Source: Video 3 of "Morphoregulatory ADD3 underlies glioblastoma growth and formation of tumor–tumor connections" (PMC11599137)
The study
The authors examine the shapes of human glioblastoma stem cells and what the actin-associated protein ADD3 (adducin-γ) does in them, using the Onda-11 glioblastoma line grown in serum-free stem cell medium on laminin. They sort cells into four shape classes: nonpolar (no protrusions), flat polar (big flat body with some protrusions), circular multipolar (small and rounded with many short protrusions) and elongated (long thin body with one or more long thin protrusions).

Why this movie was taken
It is a control for cells overexpressing ADD3. The cell carries GFP and an empty vector and is classed as nonpolar at the start. GFP (green) fills the cell and shows its outline. There is a single panel. Confocal imaging (20x) began 48 h after transfection; z-stacks of 18–20 µm are shown as maximum projections. Stacks were taken every 30–40 min, and the printed clock (hh:mm:ss) runs from 00:00:00 to 61:43:20. Scale bar 50 µm.

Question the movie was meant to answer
Does the shape of a control cell, or of any progeny, stay the same or change over time, including in relation to mitosis?

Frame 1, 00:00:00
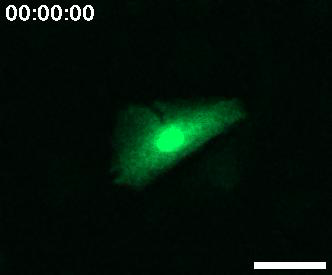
A single glioblastoma stem cell sits spread on laminin, in interphase and without any true process. Its shape depends on integrins gripping the laminin, actin polymerisation pushing the margin outward, actomyosin pulling it back, and microtubules and intermediate filaments supporting any long extension. In other cells, adducins cap actin filaments and tie them to spectrin beneath the membrane (PMC5564661), so extra ADD3 could plausibly alter this balance. Here the empty vector leaves ADD3 at its own level, so the movie tests how far shape drifts unaided, and whether mitosis, when adherent cells usually round up and rebuild their cytoskeleton, resets it in the progeny.

The cell now extends roughly 105 µm as a thin, broad sheet tapering to a blunt end, which fits the nonpolar class. One long margin is straight and smooth, probably held taut by a contractile actin bundle, though a dimly fluorescent neighbour lying alongside could also limit it. The other side fans out into dim, thin lamella with small points at one corner, and a narrow cleft near the nucleus probably separates two lobes. The compact oval GFP peak marks the nucleus and the thick cell centre, since free GFP enters nuclei; the intact oval and flat body argue against mitosis. Direction of movement cannot be judged yet.

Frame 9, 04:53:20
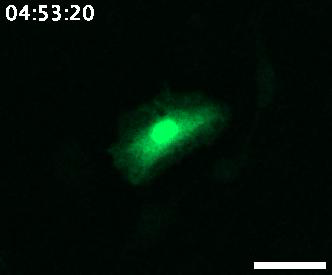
The control cell remains in interphase and broadly nonpolar while remodelling its edges. Its tapered end has pulled back by roughly 10 µm and become blunter, probably because adhesions there released and actomyosin drew the cortex in. Thin lamella now borders both long sides, and GFP is concentrated in a thicker band through the nucleus. The nucleus has shifted only a few micrometres and stays a compact oval, so this is local edge turnover more than sustained migration. A fine projection by the narrowing cleft is too short and faint to count as a stable process.

A dimly fluorescent neighbour beside the straight margin became round by 01:50, appeared as two adjoining bodies by 02:26, and then apparently separated, so it probably divided, though its dimness leaves this uncertain. As it rounded, the control cell's sharp margin softened, then extended thin lamella toward the vacated space. This strengthens the earlier idea that a neighbour limited that edge, although relaxation of a contractile bundle could also contribute.

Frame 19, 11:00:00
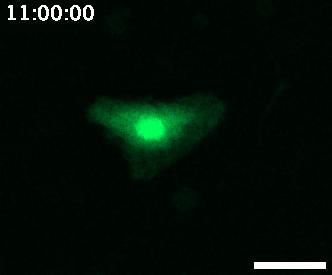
The control cell is redistributing its protrusion and adhesion, turning a tapered sheet into a three-cornered one without dividing. A small point on the formerly fan-shaped side sharpened by about 08:00, lengthened, and then filled into a broad lobe roughly 20 µm beyond the old edge. The neighbouring points withdrew, leaving inwardly curved margins between corners. Such arcs usually form where actomyosin pulls on membrane held at separate adhesions, so new integrin anchorage probably stabilised this corner.

The thick GFP-rich cytoplasm has swung toward the new lobe, while the lower corner persists as thin lamella. The nucleus stayed nearly in place until about 10:23, then moved roughly 8 µm toward the new lobe in one imaging interval. In that same interval the lobe advanced about 6 µm and the opposite end drew in by a similar amount, while the lower corner held. This looks like one quick pull on the cell body once the new corner was anchored, probably by traction or cytoskeletal coupling, more than steady migration. The cleft and fine projection have disappeared, confirming they were transient. The broad corners may be an early shift toward flat polar, but none is a thin process, and the compact nucleus indicates interphase.

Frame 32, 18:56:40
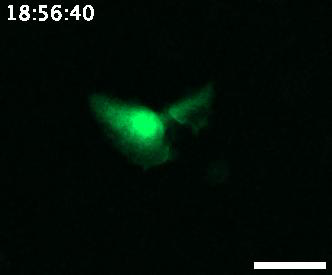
The control cell is dividing its cytoplasm into two territories without entering mitosis: a nucleated body and a lobe joined to it by a thin, dim neck. A notch formed beside the nucleus by about 13:30 and deepened into a V by 14:40. By 16:30 the sheet between nucleus and lobe had thinned sharply, and by now most of it has cleared, leaving a narrow strand.

Local actomyosin contraction probably narrowed this region while adhesions held the lobe's far tip; the ragged points on its inner edge fit membrane retracting between anchors. An unlabelled neighbour wedging across the sheet could create the same gap, and the smooth, curved edge beside the nucleus keeps that possible.

This is not cytokinesis: the cell never rounded, and the lobe has no nuclear GFP peak. The nucleus has shifted only about 5 µm away from the lobe, which is dimming and shrinking while the body looks thicker, so the lobe may be a retracting protrusion. Whether the neck will hold, shorten or break is unclear.

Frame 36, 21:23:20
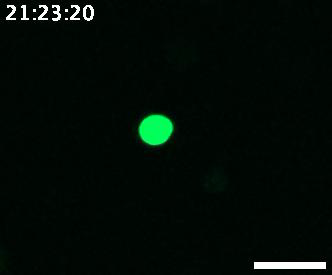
The control cell has abandoned its spread shape and become a smooth ball about 22 µm across, most likely by rounding for mitosis. It had been contracting for hours: its spread area fell from about 2,700 µm² at 18:56 to 2,200 µm² at 20:46, while the lower corner narrowed and thickened, but it was still anchored at its corners. All visible extensions were then lost within one imaging interval, under 37 minutes.

In other adherent cells, Cdk1 activity at mitotic entry dismantles focal adhesions (PMC9106588) while RhoA-driven actomyosin stiffens the cortex (PMC3763371) and osmotic pressure swells the cell, making room for a spindle. GFP now fills the ball evenly with no nuclear peak, which fits nuclear envelope breakdown, but thickness and saturation could hide a nucleus. The smooth outline without blebs makes death less likely; simple detachment remains possible until daughters appear.

The lobe never refilled before rounding. Its base broadened a little around 19:33–20:10, but it kept losing GFP and was thin and patchy by 20:46, still joined by its neck, so it was probably already being withdrawn. No fragment remains, so its remnant was probably reabsorbed.

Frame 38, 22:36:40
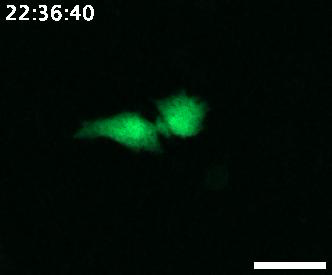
Mitosis is confirmed: the mother cell split into two GFP-filled daughters, which are now respreading on laminin with different shapes. She was still a single ball at 21:23, and at 22:00 the daughters were compact, similar-sized bodies meeting at a narrow waist, so furrowing fell within that 37-minute interval, and chromosome segregation probably did too. This rules out simple detachment.

Each daughter first put out small points and lamella mainly on the side away from its sibling. In other cells, falling Cdk1 activity lets integrin adhesions and Rac-driven actin return, while RhoA keeps the furrow contracted, which could explain this bias. By now both have flattened and so dimmed; one tapers outward into a broad tail, the other fans into a many-pointed polygon. Together they already cover about as much laminin as the mother did just before rounding, and some 70% of it lies within her last outline. In other cells retraction fibres guide such reuse of the footprint (PMC7614879), but none shows here. Their blurred GFP peaks probably mark reforming nuclei and thick centres.

A small faint patch between them may be a bridge remnant or overlapping lamella, so abscission is unproven. Neither daughter has simply restored the mother's last shape, but respreading is too recent to assign lasting classes.

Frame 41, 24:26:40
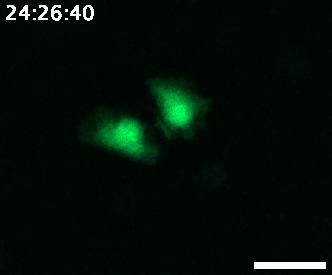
The two daughters are settling into interphase as separate, flattening cells. The patch between them now reads as a flap of the many-pointed daughter: by 23:13 it lay along that cell with a clear gap beyond it, and it later merged into that cell's thin skirt. It could include a retracted bridge remnant. No GFP-filled bridge is visible, but a fine midbody link could be too dim to see, so abscission is likely rather than proven.

Each cell's GFP peak has sharpened into a compact body surrounded by dimmer lamella, as expected when the nucleus has reformed and the cytoplasm thins around it. The nuclei have moved only about 5–8 µm further apart, mostly by 23:13, so spreading outweighs migration.

The tailed daughter has broadened its narrow tail into a faint fan and kept a blunt corner near its sibling, probably by swapping a focused protrusion for wide lamella; it still looks nonpolar or early flat polar. Its sibling has become roughly triangular, with short points around its base. Small and ringed by short points, it leans instead toward circular multipolar, a class the mother never resembled. Each covers about 1,400 µm², well under half the mother's area at the start, and neither has a long, thin process.

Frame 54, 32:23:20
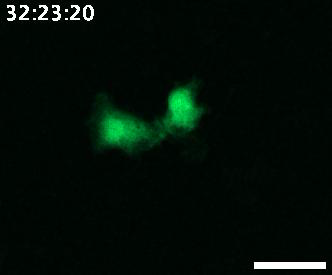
The daughters are diverging in shape while their margins make renewed contact. The clear gap between them closed by 27:30, when ragged lamella reached across it. A small tag of the formerly triangular daughter followed by 31:10, and thin, dim protrusions now touch or overlap. Because a GFP-free gap lasted until about 26:53, this is more likely new contact than a persistent bridge, although a fine midbody link was never excluded and a projection cannot prove adhesion.

The nuclei have meanwhile ended about 8 µm further apart, so the cells are reaching back without converging. The once-tailed daughter has reversed its asymmetry: its nucleus now lies toward the outer side and its cytoplasm tapers toward its sibling. Between 29:20 and 30:33 it also drew out a tall corner and a thin spike on its outer side, then lost the spike, so it is becoming many-cornered.

Its sibling raised two horns facing away from it, with an inwardly curved edge between them, then lost them as a pair by about 29:56 and thickened, probably as adhesions released and actomyosin contracted. It keeps short points, so it fits circular multipolar best, and nothing indicates mitosis.

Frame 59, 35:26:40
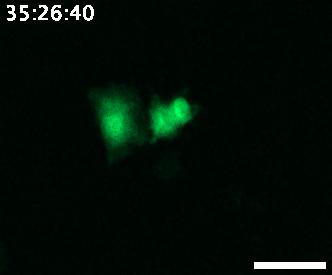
The daughters have thinned most of their contact while swapping shapes, with the nuclei still about 44–47 µm apart, so both are remodelling rather than migrating. The once-tailed daughter withdrew its taper from its sibling between about 33:00 and 34:13 and spread crosswise instead, becoming a roughly 50 µm wide sheet with corners drawn out at both ends. New adhesions at those corners, with actomyosin tension between them, probably replaced the single focused protrusion.

Its sibling did the reverse: a thin projection reached toward the other cell at 33:00, then shortened as thick cytoplasm filled a broad lobe behind it. The nucleus probably stayed put and now appears as a compact ball at the rear. The lobe's second GFP peak is probably thick cytoplasm, though a projection cannot exclude nuclear lobing.

Only faint lamella, mostly the once-tailed daughter's, now lies between the thick bodies, which weakens the idea of a lasting bridge although the margins may still touch. The sibling carried short points around much of its outline from 33:36 to 34:50 and still keeps several, so it continues to fit circular multipolar.

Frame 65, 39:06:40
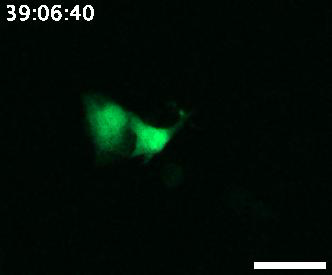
The sibling has moved bodily toward the other daughter and left its old rear behind as a thin tail, so it is now translocating as well as remodelling. It first extended a pointed lobe that met the other cell's lamella at about 36:40. From 37:16 its thick centre moved forward, fastest in the last 75 minutes, ending roughly 27 µm from the former rear ball. New adhesions at the front probably held while rear actomyosin contracted. The roughly 20 µm tail, with a small bead and ragged points, fits membrane stretched between rear adhesions that release late. If the ball was only thick cytoplasm and the nucleus already lay in the lobe, the nucleus moved less.

The earlier loss of contact was temporary: a broad overlap at 37:16 opened from below, leaving a strap still joining or overlapping both cells. The other daughter's GFP peak shifted briefly toward its sibling, then returned, while its corners held. The sibling's tail makes it look more elongated, but it may simply retract.

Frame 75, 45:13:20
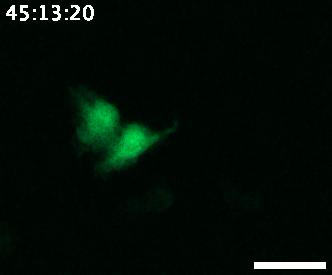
The sibling has turned its advance aside and is now elongating along the other daughter's flank. Until 40:56 it stayed compact and thick behind an inwardly curved front, with its strap reaching the other cell. By 42:10 the strap had thinned into faint lamella, while thick cytoplasm poured into a broad lobe from the lower front corner. Contact may have suppressed protrusion head-on, leaving Rac-driven actin to advance where laminin was free; pulling from that corner's adhesions could do the same.

Its GFP-rich centre has moved about 17 µm, so translocation continued, and its dimming fits flattening. The tail did not simply retract: it frayed into faint lamella and short prongs by 43:23–44:00, then resolved into one thin process. At roughly 65 µm tip to tip, the sibling now approaches the elongated class, though this is recent.

The other daughter drew in its lower corner, extended its outer upper one and shifted about 6 µm away. The cells still abut or overlap, and neither rounds for mitosis.

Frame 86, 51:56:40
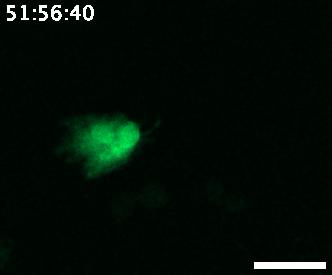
The daughters have packed tightly together, and the sibling has lost its brief elongated shape. The other daughter drew in its outer upper corner by about 48:16, then spread by 48:53 into a ragged lamella facing away from its sibling while its thick centre pressed against it. The GFP-rich centres now lie roughly 15–20 µm apart, down from 27 µm.

A dark seam at 50:43 and the two persistent lobes of GFP argue against fusion, although the projection now hides where one cell overlaps the other. Contact probably suppresses protrusion between them, leaving Rac-driven actin to advance over free laminin.

The sibling contracted into a compact, thick body by 47:40–48:53, and a lobe probably its own now lies along the lower flank. Its process briefly bore a beaded tip at 49:30, then became a faint thread behind a smooth, rounded rear; the tip has drawn in about 12 µm. This fits a retraction fibre drained of cytoplasm more than a stable process. Neither cell rounds for mitosis.

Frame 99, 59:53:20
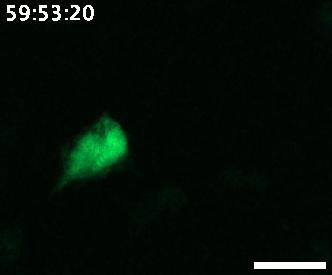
The daughters remain pressed together as two cells, edging along the laminin as a pair while their shapes keep turning over. The sibling's rear thread persisted to 53:10, shrank to stubs by 54:23 and was gone by 56:13, supporting a retraction fibre over a stable process. Its thick body then formed a band along the shared flank, strengthening the view that the lower lobe was its own. By 57:26 it had contracted into a sharp-cornered wedge, then lost the outward point and rounded, with a thin flap, probably its own, beside the contact.

The other daughter gave up most of its ragged outer lamella and drew its cytoplasm into one tapering corner, which reached about 16 µm beyond the body at 58:03 and then shortened to about 8 µm. Both GFP-rich centres moved roughly 10 µm that way, staying some 13–20 µm apart. The sibling had made much of its move by 53:10, before this corner formed, and swung back outward around 57:26, so steady traction from the corner cannot explain the whole shift; adhesion between the cells or simple crowding may keep them together. About 38 h after division, neither has rounded for mitosis or kept an elongated shape.

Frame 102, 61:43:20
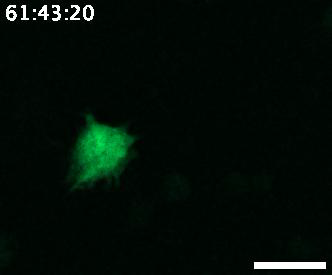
The daughters have stopped shifting along the laminin and packed into one compact, spiky cluster. The sibling's smooth outer side put out short points by 60:30. The other daughter's tapering front broadened into ragged lamella by 61:06, then narrowed again, with its tip now about 10 µm further back. That reversal further weakens the idea of steady traction from one anchored front; new, scattered adhesions pulling against contractile cortex probably explain the points around the cluster, including a roughly 10 µm one on the upper side.

The cleft between the two GFP peaks was clear at 60:30, faded by 61:06 and is now unresolved. One cell probably overlaps the other in projection; fusion is less likely but cannot be excluded, and individual shapes can no longer be classed securely, though a compact body with many short points suits circular multipolar better than nonpolar.

This control lineage therefore changed shape repeatedly in interphase as well as through mitosis. Nearly 40 h after division its two daughters together cover about half the area their mother did at the start, and neither shows a lasting elongated shape.

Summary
This control glioblastoma stem cell keeps remodelling its shape, probably through a shifting balance of laminin adhesion, actin-driven protrusion and actomyosin contraction; GFP shows only the outline, so these mechanisms are inferred. It began as a broad sheet without true processes, became three-cornered by 11:00, and by 18:56 held a far lobe by a thin neck, all in interphase. The lobe kept thinning while the spread area fell by about a third from its 15:00 value. Between 20:46 and 21:23 the cell lost its extensions and rounded, and by 22:00 two daughters had formed.

The daughters respread largely over their mother's footprint but with different shapes, flattened by 24:26, then renewed contact from about 27:30. After this contact thinned, the sibling moved toward the other daughter between about 36:40 and 39:06, leaving a tail. It looked elongated at 45:13, but contracted by 48:53 and lost its rear thread by 56:13. The pair packed together, edged along as a unit until about 59:53, and ended as a compact, spiky cluster without a second visible division.

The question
Shape changed over time, both before mitosis (00:00, 11:00, 18:56) and in the progeny (22:36 to 61:43). In interphase the mother's outline drifted but her class did not clearly change: she stayed broadly nonpolar with flat-polar-like moments. The clearer change of class came across mitosis: the progeny are much smaller cells with several corners or short points, most plainly the sibling from 22:36 to about 36:40. The authors' legend reads both daughters as multipolar; the frames support this well for the sibling and less firmly for the other daughter, which often looked like a cornered sheet. The only near-elongated shape, the sibling around 45:13, was transient. The companion ADD3-overexpressing nonpolar cell (Video 5) instead grew long processes even before dividing and ended with an elongated daughter spanning roughly 300 µm with its processes, far beyond anything here. One lineage of each kind cannot prove what ADD3 does, and overlap prevents secure classification at 61:43.

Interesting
1. The mother nearly separated a non-nucleated lobe at 18:56, and the lobe went on losing cytoplasm until she rounded. This could be contraction between strong adhesions, a neighbour indenting the sheet, or withdrawal that had already begun before mitotic entry. The thinning is certain; its cause is not. Imaging actin, myosin, a cell-cycle reporter and a label in neighbours, with mild myosin II inhibition, would separate these.

2. The daughters touched, parted, met again and packed together. This could reflect sibling adhesion, attraction or chance crowding, and thin links could carry signals. Renewed contact or overlap is fairly sure; adhesion is not. Two-colour labelling, cadherin perturbation, dye transfer and comparison with unrelated pairs would test it.

3. The sibling's apparent elongation came with forward movement, and its rear process thinned to a thread and vanished. A retraction fibre could therefore mimic an elongated class in still images. I am moderately confident. Markers for microtubules and focal adhesions, imaged every few minutes, would distinguish a supported process from a trailing fibre.

